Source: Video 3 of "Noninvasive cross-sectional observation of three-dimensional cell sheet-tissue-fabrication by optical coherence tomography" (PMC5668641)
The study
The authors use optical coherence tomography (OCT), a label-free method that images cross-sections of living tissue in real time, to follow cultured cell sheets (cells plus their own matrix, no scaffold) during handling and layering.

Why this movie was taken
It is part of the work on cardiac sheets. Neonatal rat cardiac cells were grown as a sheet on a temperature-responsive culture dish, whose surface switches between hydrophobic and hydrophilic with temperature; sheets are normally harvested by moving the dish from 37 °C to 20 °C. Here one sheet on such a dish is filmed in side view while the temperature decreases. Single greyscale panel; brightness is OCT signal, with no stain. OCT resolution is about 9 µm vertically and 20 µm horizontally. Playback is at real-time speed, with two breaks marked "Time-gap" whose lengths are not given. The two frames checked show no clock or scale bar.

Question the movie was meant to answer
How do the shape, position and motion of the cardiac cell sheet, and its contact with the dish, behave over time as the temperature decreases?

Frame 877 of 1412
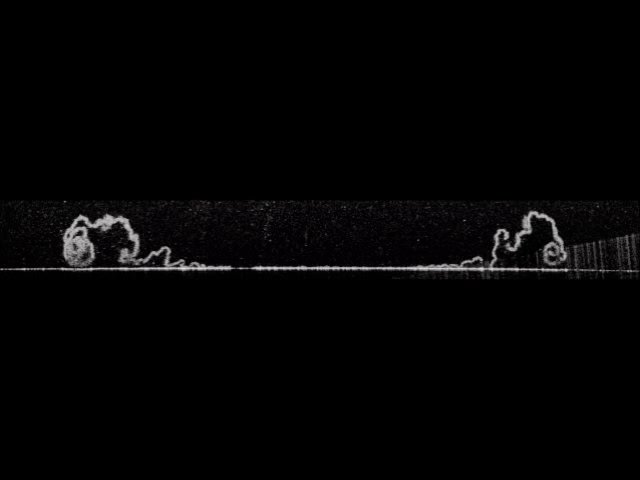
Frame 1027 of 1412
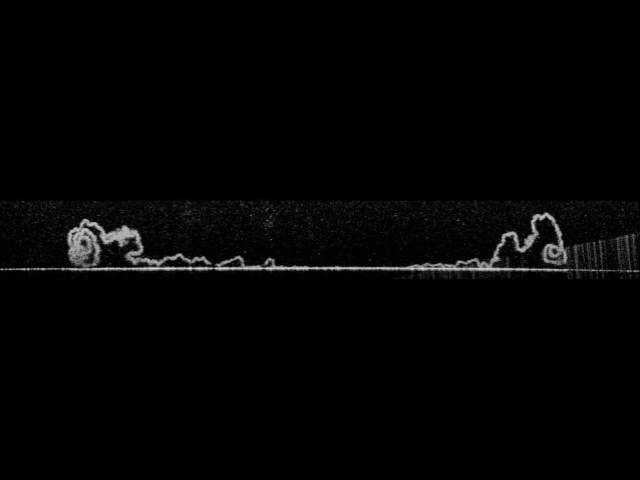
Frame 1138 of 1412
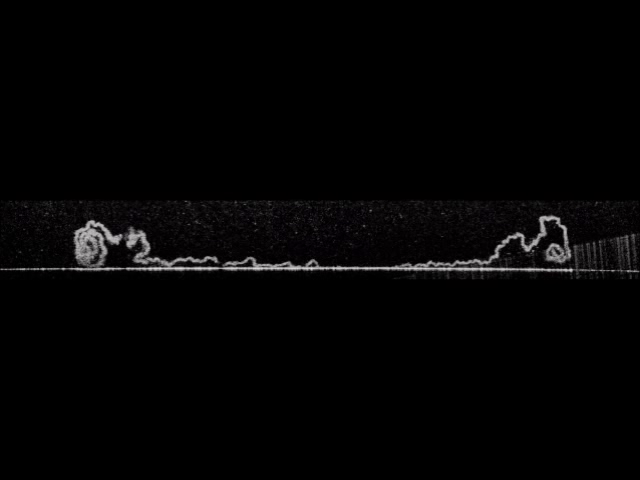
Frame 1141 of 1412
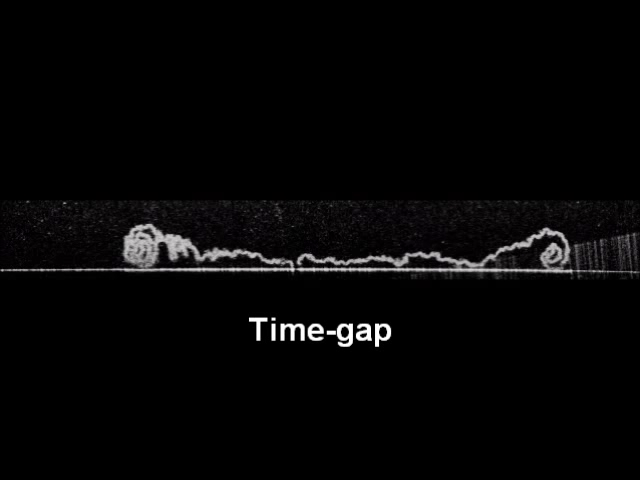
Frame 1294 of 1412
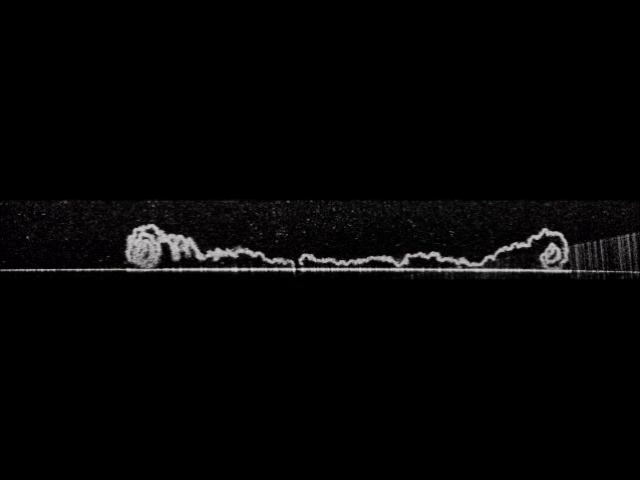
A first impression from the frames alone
A piece of sheet crosses bare dish, closing the hole ahead of it while a gap opens behind it. Seen: the flap beside the hole slides toward the facing edge, which rises as a small buckle. By about frames 999-1027 a gap separates the moving segment from the wavy strip behind it, and that gap then travels inward with its edges. Inference: within this slice, a free leading edge has nothing ahead to pull it, and a gap behind it argues against a simple push. A hole in a uniformly tensed sheet would also be expected to widen on release. The driving force may therefore come from tissue outside the slice, for example a ring-shaped or sideways contraction around the hole, or the segment may be joined to the strip out of plane and pushed. The notes' account of tension along the slice does not fully explain this.

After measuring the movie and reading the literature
Released heart-cell sheet slips into its hole
In one film of one beating heart-cell sheet letting go of its dish, a folded piece beside a hole suddenly slid about 13 pixels across bare plastic, more than halving the hole, and a thin gap became visible behind it afterwards.

What cannot be tested comes first. This is one slip, in one slice of one sheet. None of the four other movies films release, and no volume scan, parallel slice or drug treatment exists. The movement is measured; its cause is inferred.

The sheet has coiled up at both edges and is stuck down in its centre. A hole lies between its coil-side flap and the stuck layer. Its dish line is as dim as bare dish (128 vs 121; attached sheet about 190). Over 50 images its lips stayed at 230.4 and 252.5 px.

The reader's description holds, but the timing weakens one inference. From frame 895 to 967 tissue behind the hole crept forward while the lip moved under 2 px, and a bump beside it rose from 6 to 15 px. Between 967 and 979 the lip jumped 13 px and the bump became lower. Movement was about 13 px at the front and 2 px at the foot of the coil-side arch. The hole fell from 20 to 9 px. A gap behind was resolved only from 997 and reached 6-7 px. So the gap does not argue against a push during the main slip. A finer break is possible: the signal there dipped to the threshold at 973, and the later gap never became as dark as the hole.

The facing edge moved outward during the slip, before the flap reached it in this slice. That suggests a link around the hole and fits poorly with a simple ring drawing both lips inward. Later, strip and segment advanced together across the gap, again suggesting a link outside the slice.

My preferred account is load, stick and slip (about 0.5). Two measurements go against its simplest form. Traced tissue length was not conserved: it grew about 5 px in the slip and 16 px by 1021, so stretch, an outside pull or tissue sliding into the plane must add something. And movement largest at the front would also follow from a pull ahead. Outside pull (0.25) and sliding through the plane (0.2) stay open. Locking to the heartbeat was not shown (p 0.11) with a weak test.

The imaging plane did not visibly shift during the event and no edit falls inside it.

The paper says only that the sheet detached from both edges while beating; Fig. 4, viewed, shows a transferred sheet. Shrinking, wrinkling and folding at release are known (PMC9494729). What remains new is this order of events, seen once and not found in a limited search. Parallel slices or a volume scan would decide between the accounts.

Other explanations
1. Pull from tissue outside the slice (ring-shaped or sideways contraction), the first reader's main idea: about 0.25. For: largest displacement at the leading edge, strip left behind, facing lip moves early, traced length grows. Against: the bump loads behind a nearly still lip first; the facing lip moves AWAY from the flap, where a simple closing ring should draw both lips inward. Needs volume data; not run.
2. Sheet sliding across the fixed slice, so that hole and gap are changing sections of 3-D outlines: about 0.2. For: single slice, length not conserved. Against: bump, flap and strip keep recognisable form through the slip. Dish speckle excludes a visible plane shift relative to the dish, not tissue sliding.
3. Medium flow or coil weight as ultimate driver: not separable from the account above; both coils drift right 6-7 px over 877-1129. Untested.
4. Beat-driven ratchet: under 0.05 as main cause. Coil period about 36 file frames (62% of left-coil spectral power). Front motion not shown to be locked: R 0.38, p 0.11, N 43 intervals, with similar or higher R at 72-81 frames; the right-coil control gave 0.68 but the left coil by the same measure only 0.23, so the test is weak and cannot exclude it.
5. Edit or dropout artefact: under 0.03.

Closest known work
Nearest, PMC9494729 (opened, passages): cell sheets 'generally shrink, wrinkle, and fold during detaching' from PIPAAm dishes. Same class of deformation. Left as new: only the order of events in one slice (bump loading, slip into a hole, outward-moving far lip, late rear gap).
PMC3599259 (opened, passages): dispase-lifted keratinocyte sheets shrink at once to 20-25% of area, 60-70% with blebbistatin. Bears on the driver; other cells and release method, no local front dynamics in the passages.
PMC6018151 (opened, passages): free actomyosin gels contract from the boundary, then buckle. No dish adhesion; no hole in the passages.
PMC5343287 (opened, passages): same group, OCT of human cardiac sheets; detachment within 60 min is stated, release dynamics not described in the passages.
PMC5983614 (opened, search words not found). Abstract openings only: PMC3167843 (epithelial sheet retracts after contact is broken, the opposite sense), PMC4355740 (wrinkles in partly adhered films). The literature search is limited.

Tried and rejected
Hidden cut at the slip: rejected, no whole-image jump. Plane or dish shift during the event: rejected. Across the first time-gap the match is weaker (r 0.62-0.85 at x 255-420, shift 0-1; only 0.31 at x 20-60), so how the hole arose is not judged. 'Hole' as dim attached patch: unlikely, it matches bare dish; but dish brightness is not proof of contact, since the former hole reads about 150 with tissue hovering above it. Unfolding at constant length: rejected. Beat ratchet: three of four large left-side jumps (901, 979, 1051) looked in phase, but p 0.11. Pixel aspect from wall thickness: too coarse (vertical walls 1-8 px, horizontal 3-5). Template jumps onto neighbouring bumps were mismatches and not used.

